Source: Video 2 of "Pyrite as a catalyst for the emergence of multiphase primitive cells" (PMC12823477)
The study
The authors make cell-free droplets from single-stranded DNA oligonucleotides, positively charged (quaternized) dextran and the dye substrate TMB, add ground natural pyrite, and test how mineral and droplets affect each other. There are no living cells.

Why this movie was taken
It films droplets given both pyrite and hydrogen peroxide; a companion movie shows droplets without peroxide. Single-panel brightfield view, 100× magnification, with no fluorescent marker. Oxidized TMB is blue. The standard mix is in glycine–HCl buffer, pH 4.07, incubated about 5 min at 23 °C; the exact concentrations for this movie are not stated. Scale bar 10 µm. A red box drawn on the first frame marks a region; its meaning is not explained. No clock is printed and the frame interval is not given.

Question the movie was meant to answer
How do the droplets behave when they come into contact, and what do they look like afterwards?

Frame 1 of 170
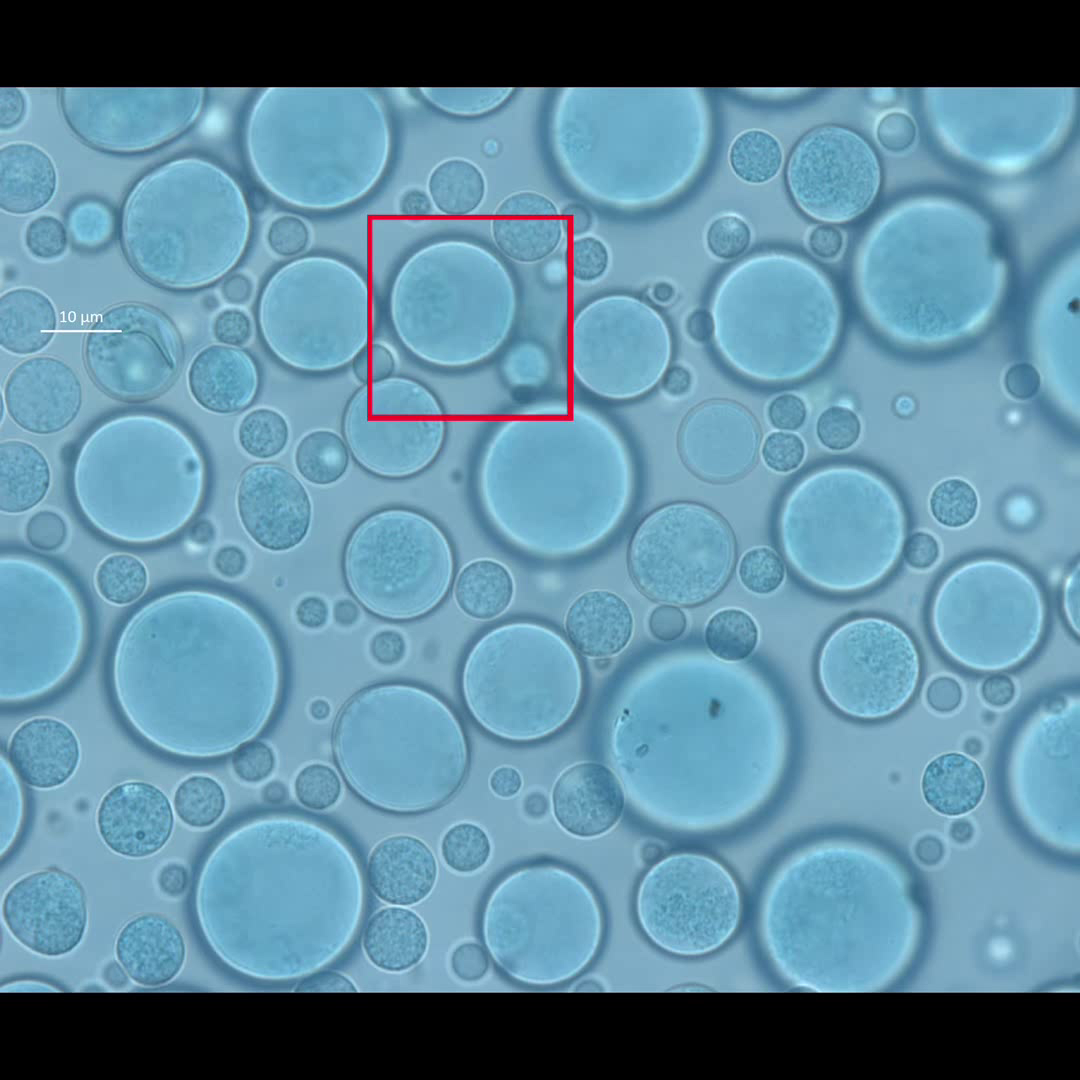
These are membrane-free coacervate droplets. Negatively charged DNA strands and positively charged quaternized dextran attract one another, release their small counterions and separate from the buffer as a polymer-rich liquid. Surface tension rounds such droplets, and two that touch normally drain the film between them and fuse, unless interfacial charge, a surface layer or a stiffened interior prevents it. In related chemistry, pyrite iron activates peroxide and oxidizes TMB to a coloured, positively charged product, which could bind DNA and alter the droplets' charge or stiffness. The movie tests whether droplets that meet in this mixture merge or remain separate.

The mixture has already phase-separated into crowded, mostly round droplets, from about 2 µm to over 20 µm across. Their stronger tint than the surrounding buffer suggests that oxidized TMB concentrates inside, although the whole field is tinted. Many small droplets have granular interiors while larger ones look smoother, perhaps from uneven internal condensation, though focal depth contributes. A large droplet carries dark specks, probably pyrite grains. Several neighbours appear to touch yet keep distinct boundaries, but some may only overlap in depth, and one frame cannot separate stable contact from fusion about to begin. A few slightly elongated droplets may be relaxing slowly or being deformed.

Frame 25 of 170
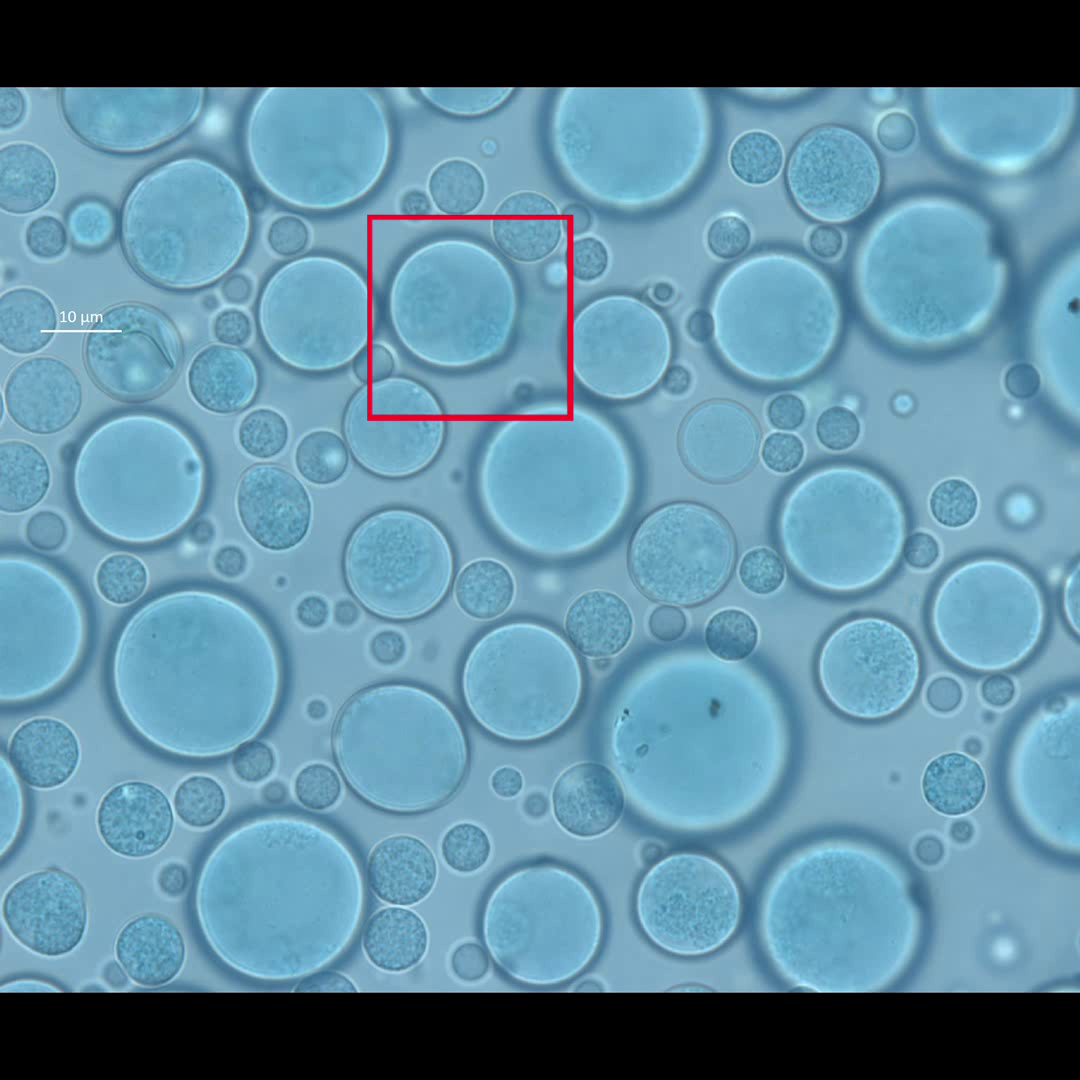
Two droplets coalesce inside the boxed region, so the interface in this mixture does not always block fusion. A droplet about 6 µm across, slightly out of focus, lies beside one of about 15 µm through frame 5. At frame 6 their outlines have joined and the small droplet has become a bulge, which at frame 11 has sunk almost completely into the larger one. The film between them probably drained and ruptured, after which surface tension pulled the two into one body. A shared, flattening contour favours this over one droplet sliding beneath the other.

The scene is refreshed only every fifth frame, so the joining fits within one refresh and its true speed is unresolved. Final rounding is slower: a faint shoulder persists at frame 25, as expected if viscosity resists surface tension. A granular patch remains where the small droplet entered, suggesting that its contents have not fully mixed. The larger droplet hardly grows because it gains only about 6% in volume. Most other close neighbours stay separate, so fusion is selective or waits for true contact in depth.

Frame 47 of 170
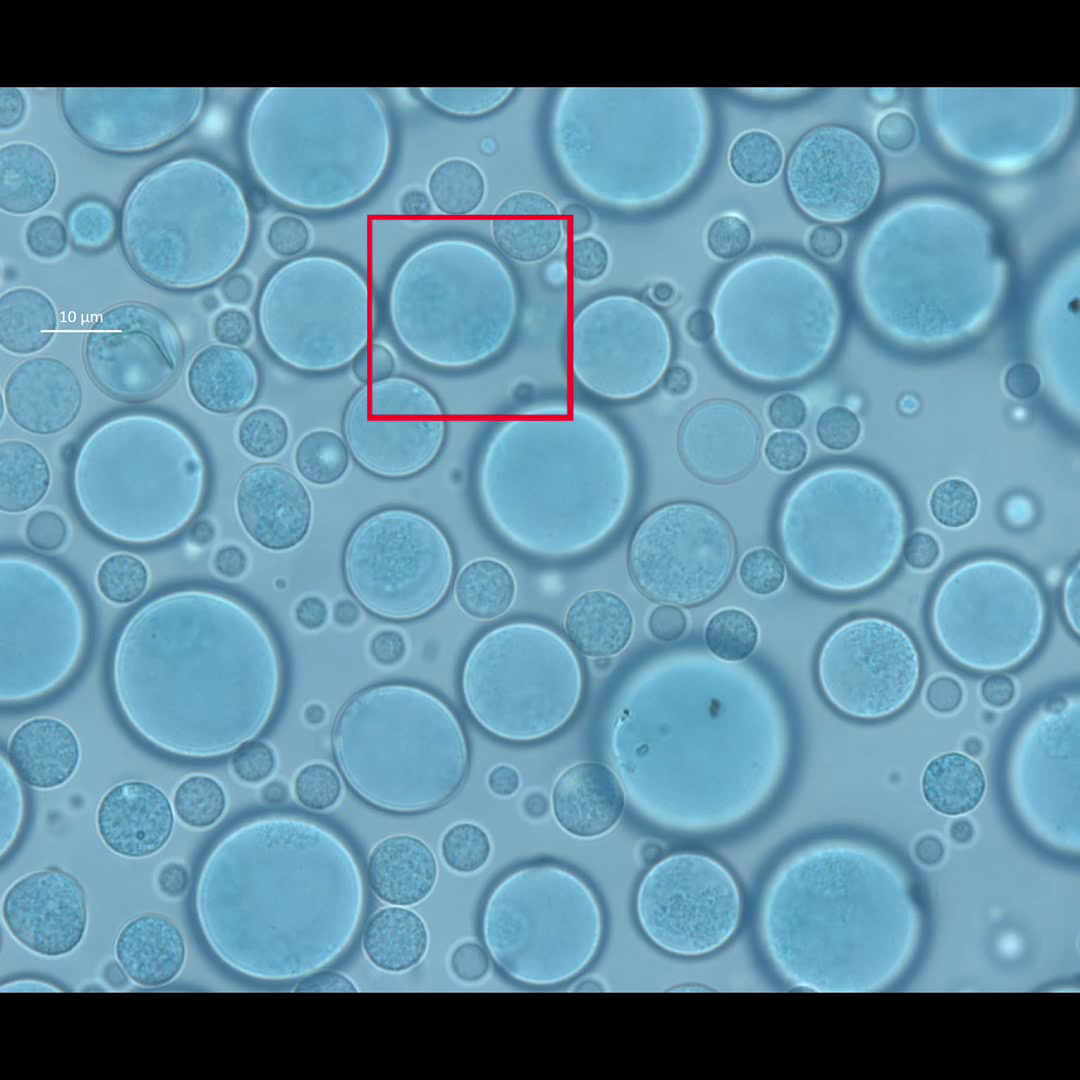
The merged droplet finishes relaxing to a near-sphere: the faint shoulder left where the smaller partner entered has smoothed into the outline by frame 47. Surface tension is still pulling the merged droplet round against internal viscosity, so it behaves as a liquid on this timescale. Granular texture remains near the entry site, so its shape recovers before its interior becomes uniform. The grains may be slowly mixing condensed material or small trapped pockets of dilute buffer.

No other clear fusion occurs. A small droplet wedged between larger neighbours keeps its own outline, as do two mid-sized droplets lying against each other, consistent with charge repulsion, a resistant surface layer or separation in depth. A granular oval droplet and another with a corner stay misshapen while the merged droplet rounds. They are probably stiffer, or pinned to the glass, so droplets in this mixture may differ in how fluid they are. The tint stays steady, giving no sign of further TMB oxidation.

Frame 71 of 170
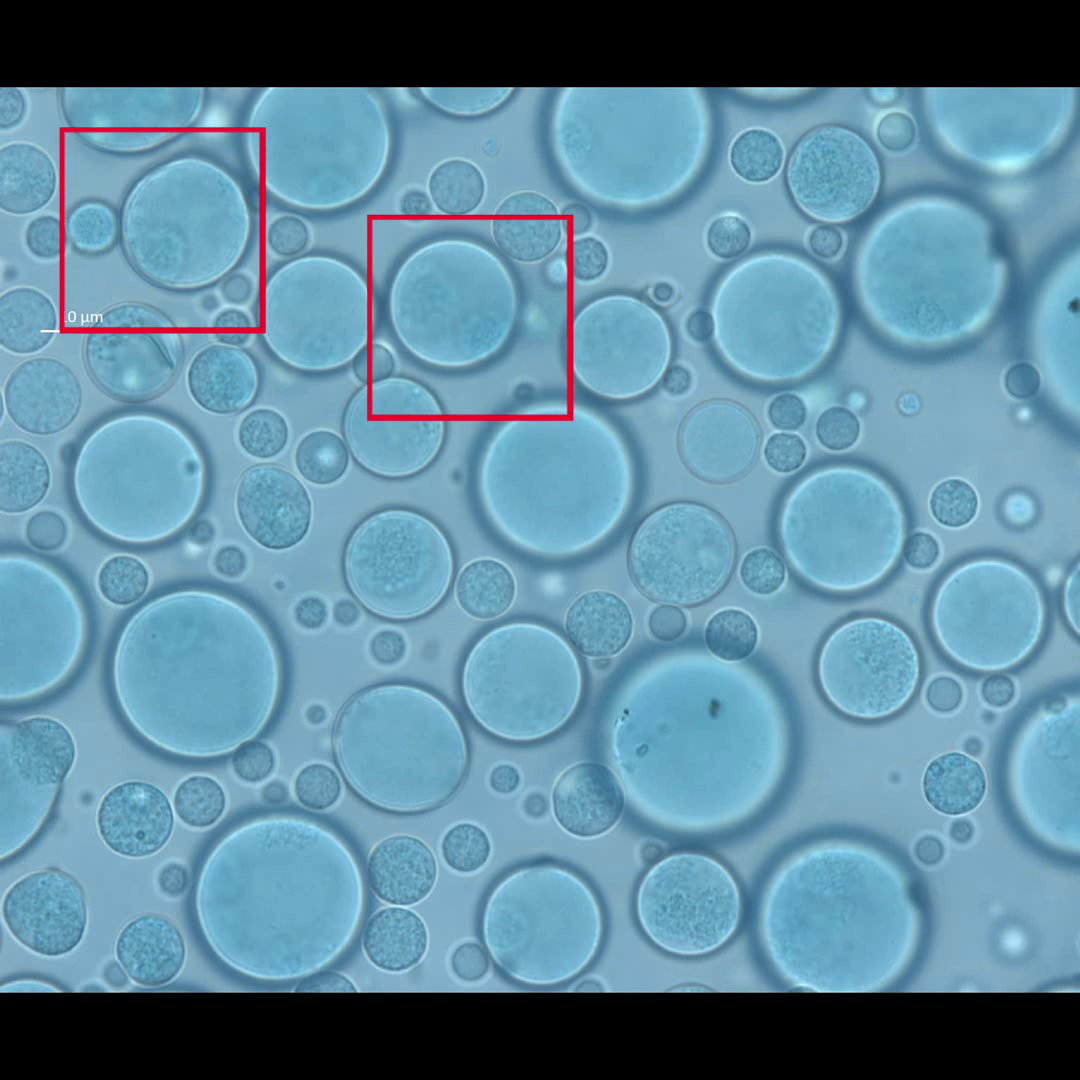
A second encounter begins at the edge of the field, where a large, smooth droplet overruns a granular neighbour about 9 µm across. Their edges stay distinct through frame 63 and overlap by frame 67. By frame 71 the large droplet's margin has advanced about 4–5 µm, and the granular one sits within a partly shared outline with a notch at the junction. This is probably early coalescence, with the film broken and surface tension drawing the pair together. The granular droplet still keeps its texture and some of its own edge, so overlap in depth is not ruled out. The large droplet also loses its dark rim as it advances, so it may be flattening onto the glass, or fusing with something out of view.

The earlier merged droplet stays round, with its granular patch remaining. The newly boxed pair, a small droplet beside a larger one with an uneven outline, is still separate. Other close neighbours also persist, so fusion remains sporadic.

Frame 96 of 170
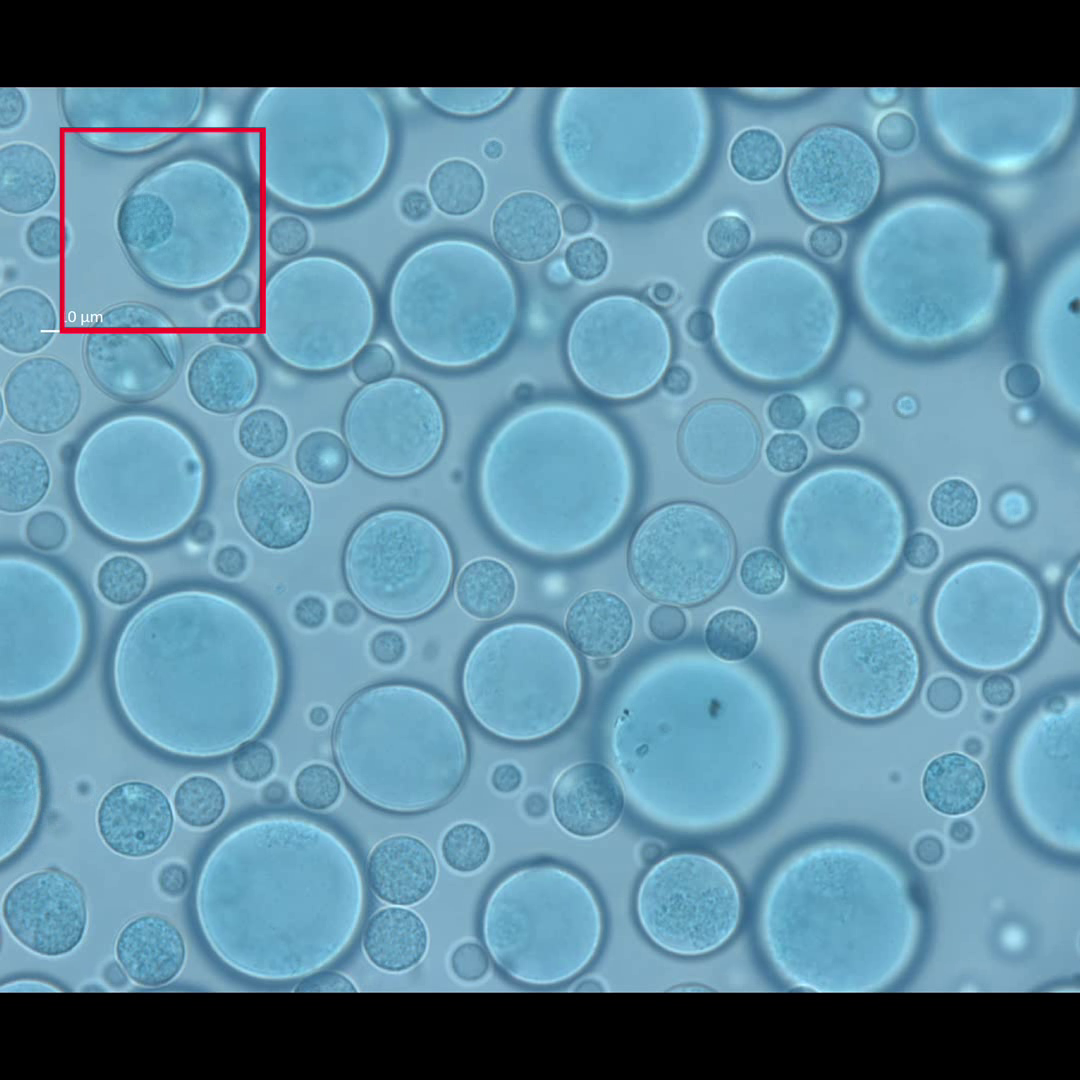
The boxed pair now coalesces. The small droplet, about 6 µm across, is separate through frame 75, joined by frame 79 and almost wholly inside its 15 µm partner by frame 88. Its tighter curvature gives it higher internal pressure, so once the film ruptures its contents are driven into the larger body. The larger contour stretches around it and remains uneven at frame 96, which favours fusion over overlap in depth.

The small droplet's material persists as a sharply bounded granular disc. Its contents are probably viscous or differently condensed, so the droplets share a surface well before they mix. The larger droplet already held a similar, fainter patch, perhaps left by an earlier fusion.

The edge encounter also now looks like true coalescence: the granular neighbour loses its own outline, and the shared body draws back, rounds up and regains its dark rim, with some grain still inside. Most other close neighbours remain separate.

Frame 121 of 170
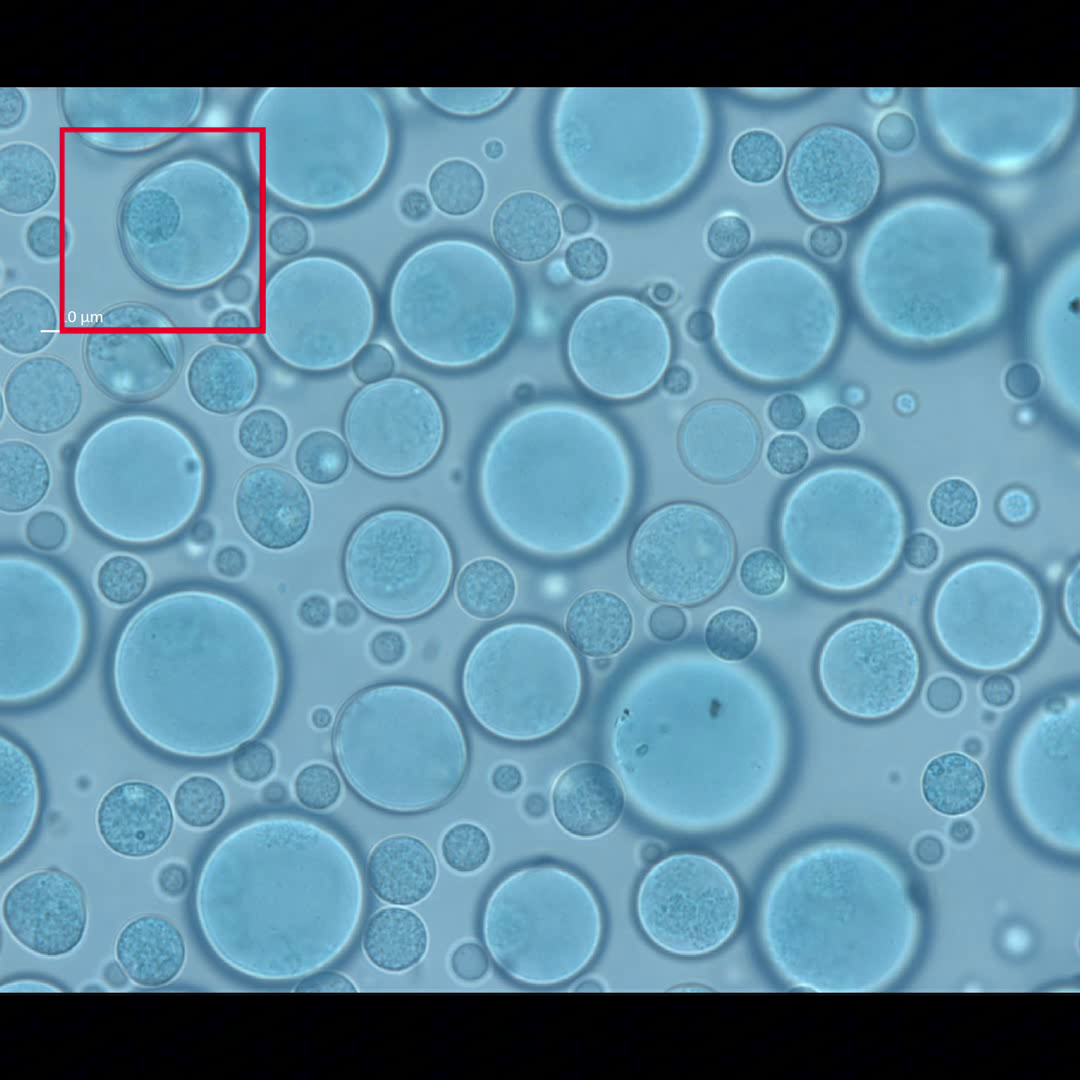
The boxed droplet is slowly swallowing its partner whole: fusion of the surfaces has outrun mixing of the contents. Between frames 96 and 121 the granular disc moves inward by less than about 1 µm, and a thin clear margin appears between it and the outer contour. The larger droplet's material has probably flowed around it. The disc keeps its size and sharp edge, so it probably behaves as a stiffer or differently composed phase with low but real tension at its own boundary. Overlap in depth is not excluded, but the shared outer outline makes it less likely. That outline is smoother, though a slight shoulder remains, consistent with viscosity slowing the final rounding.

A large notched droplet toward the field edge also changes shape. A shoulder develops where a bright crescent had lain at its rim, while the rim beside it flattens inward by about half a micrometre. It may have fused with an out-of-focus neighbour, though no joining of outlines is visible. Close neighbours stay apart while a few small free droplets drift slightly, and granular patches persist in several larger droplets. The tint also stays steady, giving no sign of further TMB oxidation.

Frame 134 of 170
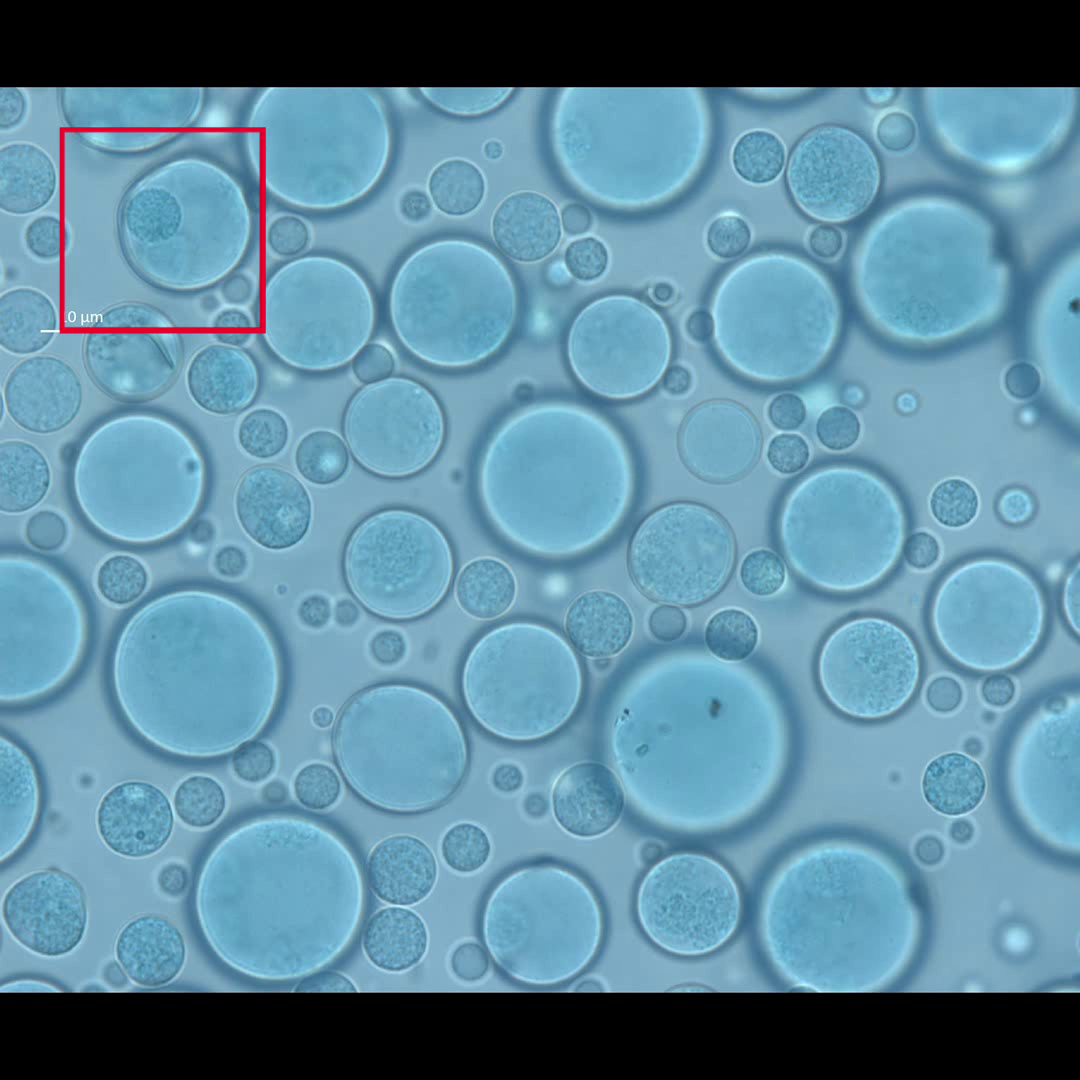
The droplets have settled into a near-standstill, with no new fusion, and the boxed pair still shares one surface around unmixed contents. The granular disc stays about 7 µm across, with a sharp edge and almost no measurable advance, so "slowly swallowing" may overstate what is now a stalled or very slow process. Ordinary miscible liquid would be expected to blur at its boundary. Persistence instead suggests that the disc is a stiff or differently composed condensed phase, perhaps DNA-rich or bound by oxidized TMB, though composition cannot be seen here.

The large droplet toward the field edge also keeps its recent shoulder, and a notched outline beside a dark body at its rim. Since the first merged droplet rounded within a few tens of frames, something probably pins the notch, such as an adhering small droplet or mineral grain, unless the body merely overlaps it in depth. Close neighbours, including a cluster of three small droplets, remain separate, so proximity alone still does not trigger fusion.

